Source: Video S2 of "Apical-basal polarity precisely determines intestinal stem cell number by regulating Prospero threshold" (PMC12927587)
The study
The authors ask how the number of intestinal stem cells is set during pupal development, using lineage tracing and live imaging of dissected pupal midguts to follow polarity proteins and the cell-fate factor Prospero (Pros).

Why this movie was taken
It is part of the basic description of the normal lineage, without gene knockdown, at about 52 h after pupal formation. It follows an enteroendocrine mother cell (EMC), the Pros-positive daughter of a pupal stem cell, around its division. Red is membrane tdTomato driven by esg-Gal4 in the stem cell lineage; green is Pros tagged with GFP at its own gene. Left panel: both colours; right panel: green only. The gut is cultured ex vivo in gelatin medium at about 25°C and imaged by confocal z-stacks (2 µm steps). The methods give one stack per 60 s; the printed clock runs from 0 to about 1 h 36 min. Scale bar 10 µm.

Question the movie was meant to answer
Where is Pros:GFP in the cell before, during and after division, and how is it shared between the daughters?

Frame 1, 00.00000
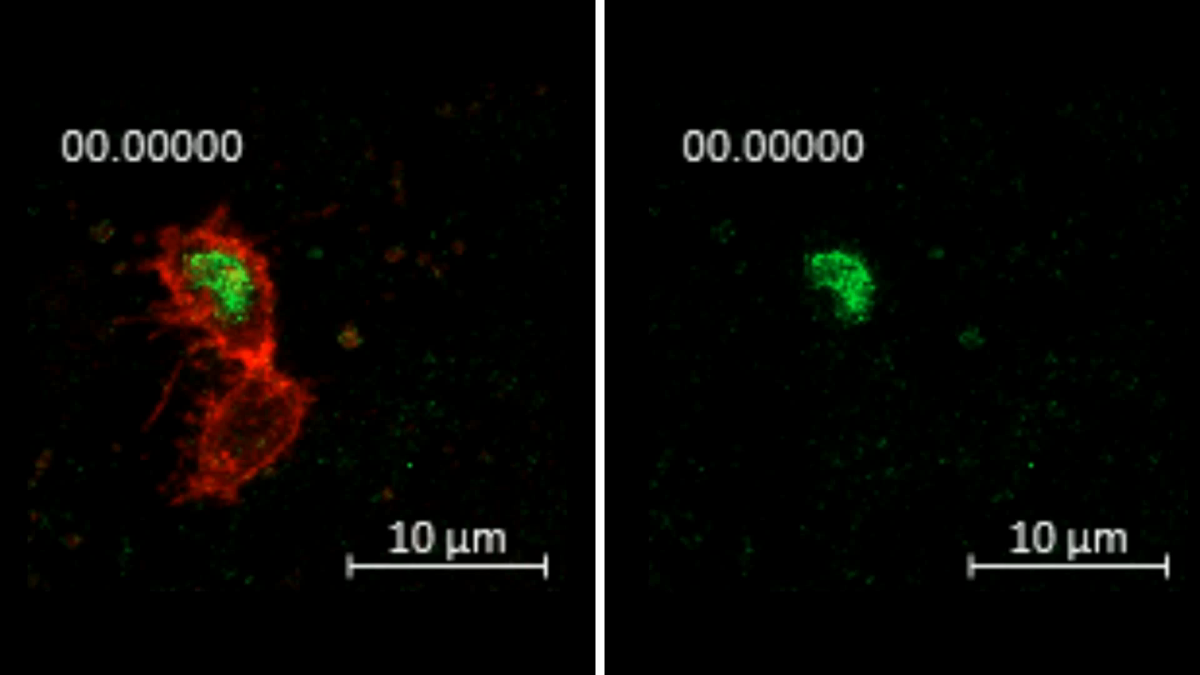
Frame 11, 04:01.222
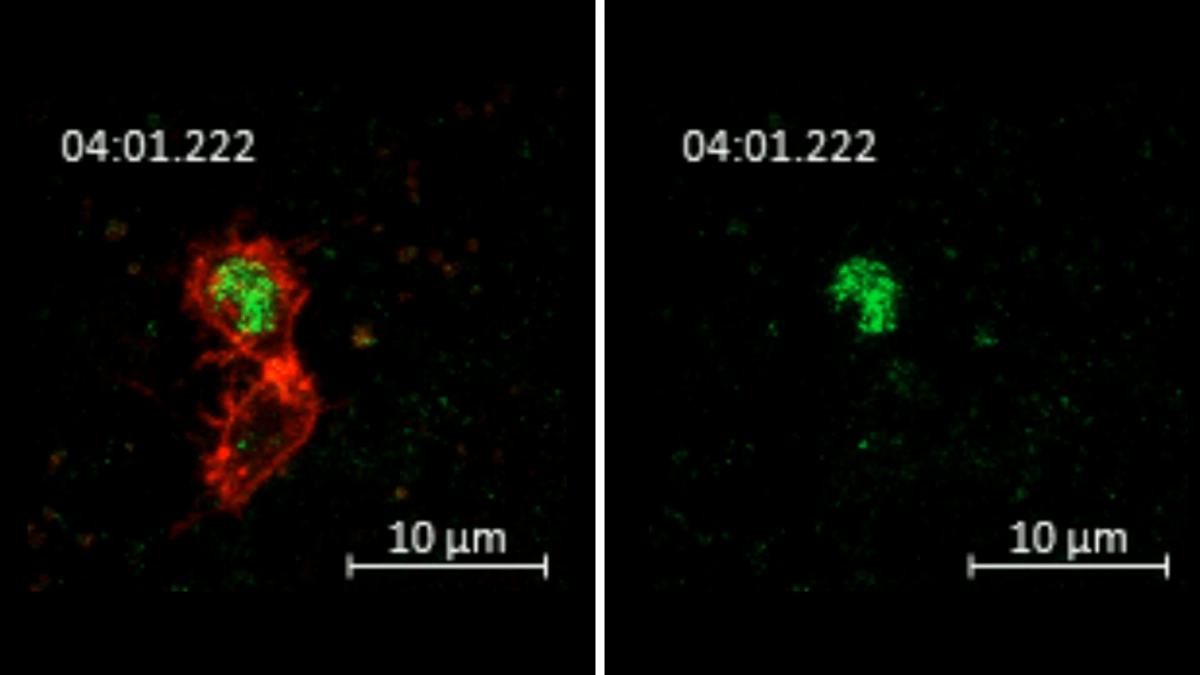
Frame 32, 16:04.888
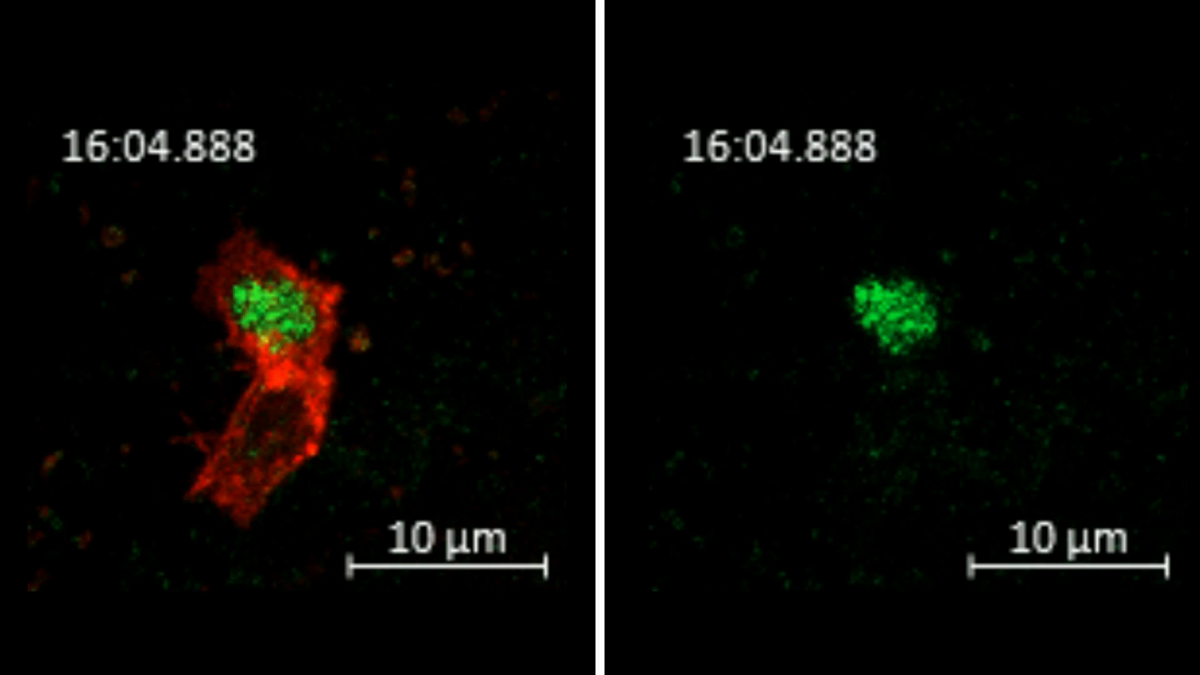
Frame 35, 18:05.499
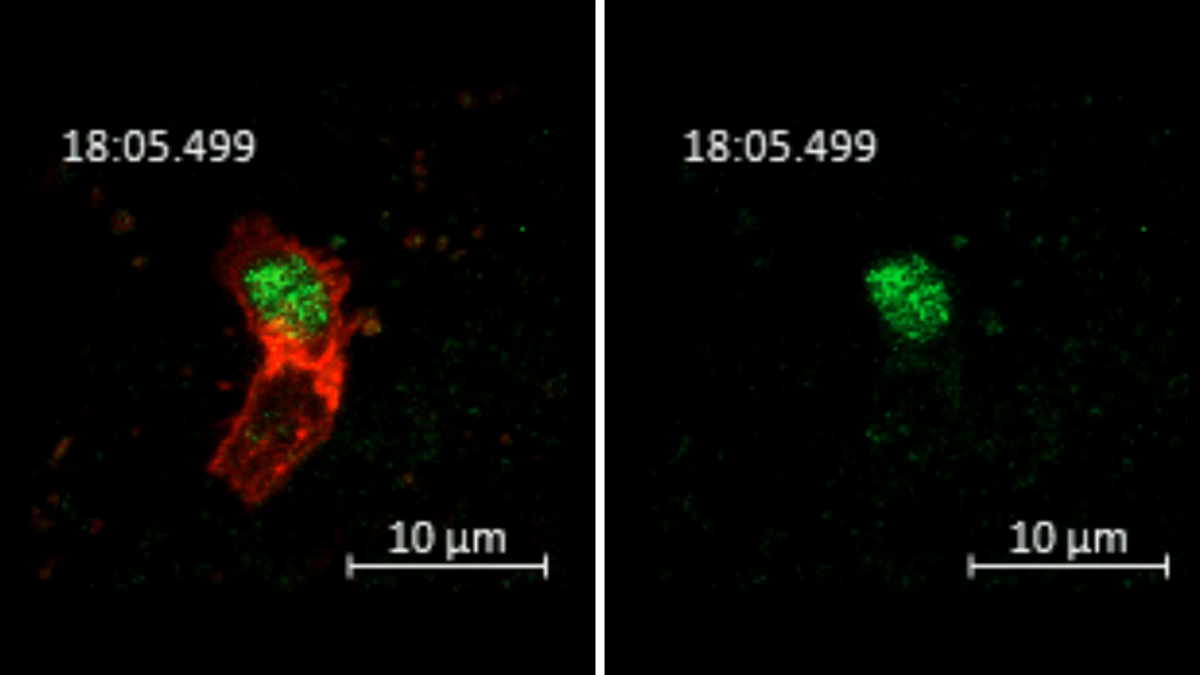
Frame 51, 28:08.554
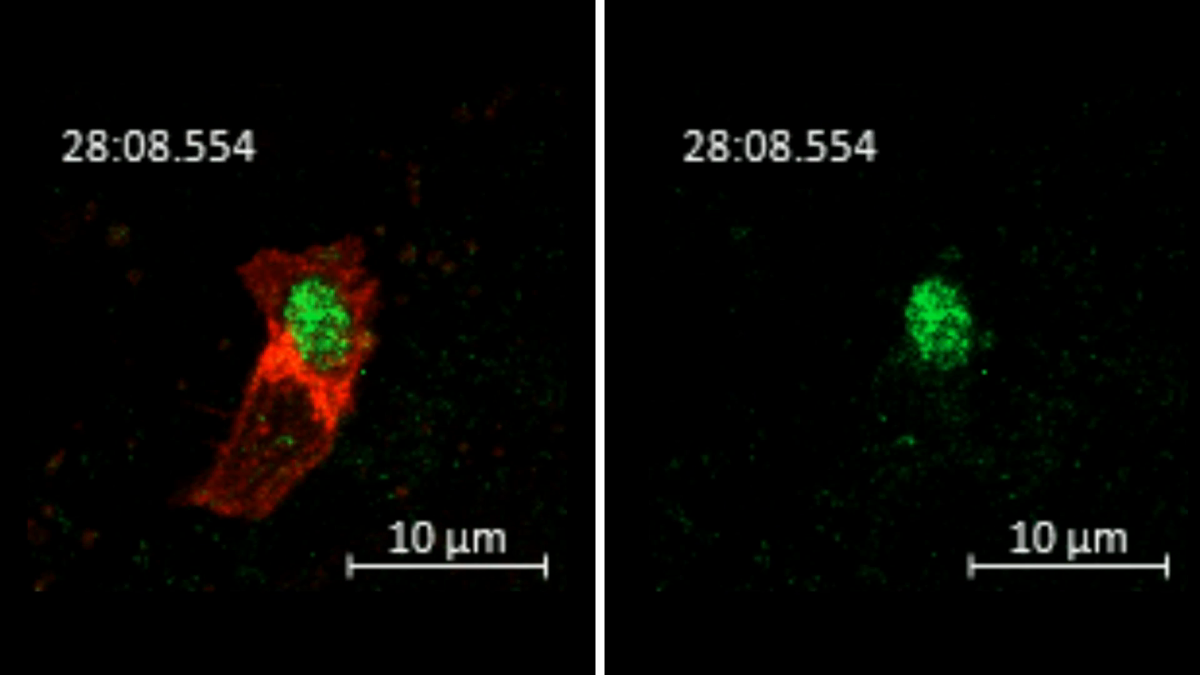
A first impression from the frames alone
The EMC travels about 8 µm and pivots around its neighbour before dividing. Seen: between 0 and 60 min the Pros domain shifts by roughly 8 µm (by eye, in the fixed close-up). The centre of the neighbour shifts about 2 µm, and the left-hand particles and beaded trail stay nearly in place. The line from neighbour to EMC swings by about 60 degrees and the centres draw closer. Shared drift cannot explain this, so earlier notes that stressed drift and local edge remodelling missed a net movement. Inference: the EMC may crawl over its neighbour while the contact acts as a hinge, or the neighbour may pull it. This would set where the two daughters end up relative to the probable stem cell. Tilting of the pair or tissue relaxation after dissection could also contribute.

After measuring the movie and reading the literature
Hormone-cell precursor swings around its sister before dividing
In one cultured fly gut, the precursor of two hormone cells moved about 8 micrometres in an hour and swung roughly 50 degrees about its attached sister cell while nearby particles stayed put; two comparable movies of altered guts show movement but no swing of that size, and the cause is untested.

What could not be tested comes first. There is one control movie of an enteroendocrine mother cell (EMC), no z data, no marker of actin, adhesion, muscle or matrix, and no perturbation of motility. Cause and generality are therefore open.

What is seen, in 1 of 1 control pair, is clear. Registered to particles outside the pair, the EMC nucleus travels 8.0 µm in 60 minutes and its body about the same. Six particles shift at most 0.33 µm. The neighbour, labelled ISCP in the paper's figure, shifts its centre 1.4 µm; its tail wanders within about 1.6 µm and ends close to its start. The line joining the cells turns by 55 to 61 degrees with hand-drawn boundaries, or 45 degrees without them. The reader's observation is confirmed, except that the centres hardly draw together; instead the contact widens roughly twofold.

Bearing changes while projected distance stays near 7 µm, so tilt is not the main cause, and field drift is excluded. Local relaxation of the dissected gut remains possible.

I favour active displacement of an EMC tethered to a pliable sister, at about 60%. Fibres lie behind both cells at first and disappear, and sheets and an arm form on the other side. Several facts weaken this. The arm does not point along net travel. Both cells carry fibres. Persistence is moderate. Movement slows for 20 minutes after rounding but returns at 80 to 88 minutes, when the Pros outline is unreliable. Nor is the contact a hinge: it moves and turns with the pair, and the neighbour reshapes. Crawling over the neighbour is thus not shown.

A swing of this size recurs in 0 of 2 long knockdown movies. In Notch RNAi the axis stays within 17 degrees while both cells shift and later pull apart. In file 10, taken as aPKC RNAi, the cells draw nearer, about 11 to 8 µm, with no net turn by 54 minutes and up to 19 degrees more near 61 minutes, by grid reading. File 7 has under ten minutes before rounding and about 10 degrees of turn. A role in placing daughters is unsupported.

The paper shows the turn only silently, in the stills of Figure 1I and S1C; its searched text discusses Pros. The nearest known result is an adult enteroblast that moved to the other side of its stem cell over days (PMC8546075); adult stem cells migrate after injury (PMC8660829). What remains new is one pupal EMC doing so within an hour before mitosis.

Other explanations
1. Stage or whole-field drift: excluded as main cause. 3%.
2. Local tissue relaxation or layers sliding at different depths after dissection: for, dissected gut, no muscle or matrix label, particles may lie outside the epithelium, no z data; both cells shift together in the two long knockdown movies. Against, the neighbour's tail stays within about 1.6 µm while the attached EMC moves 8 µm. 17%.
3. Tilt in z: bearing turns about 55 degrees in plane while projected distance holds at 6.8-7.6 µm (4-54 min); tilt would do the reverse. It may add at 60 min. As main cause 3%.
4. Neighbour pulls or its reshaping turns the EMC: for, hand-mask area 34 to 44 µm2, its axis turns, contact widens. Not excluded. 12% as sole cause.
5. Passive recoil after loss of left-hand adhesions: for, fibres vanish early. Against, movement continues after they are gone. 5%.
A role in placing the daughters or preparing division: untested, and unsupported by the two long knockdown movies.

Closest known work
Nearest: PMC8546075 (passages opened). Adult midgut, over 2-4 days: an enteroblast moved to the other side of its ISC and sibling contact areas changed. Same: a lineage sibling changes position about a stem cell and contact area varies. Left as new: pupal EMC, within an hour, before mitosis, tracked against fixed particles, in one pair.
PMC8660829 (passages opened): adult ISCs migrate by lamellipodia after infection or wounding; largely immotile in homeostasis; migration linked to proliferation. Differs: adult, injury, no sibling swing.
PMC6277200 (passages opened): adult mitotic stem cells re-orient during mitosis. Differs: not translation before mitosis.
PMC5510897 (passages opened): extended, remodelled ISC-enteroblast contacts in regeneration. Same: widening sibling contact; differs: adult regeneration.
PMC10701448 (passages opened): same group's protocol; mentions gut contraction and z drift, no EMC movement in the passages read.
Eight searches gave no paper on pupal EMC movement; enteroblast work outside the open literature was not tested.

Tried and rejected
Watershed split of the two cells flipped between solutions, discarded; contact lines were then drawn by hand. Drift rejected by registration and single particles. z tilt rejected by near-constant projected distance. Claim of a clean arrest at rounding withdrawn: 1.44 µm at 80-88 min and unstable diffuse-Pros centroid. Claim of a strictly fixed tail narrowed. Scale detection failed in file 4; distances there were read from the enlarged bar, about 15 px/µm, angles unaffected. File 10 was measured only by grid reading. The kymograph band meant to follow the arm missed it and is unused.

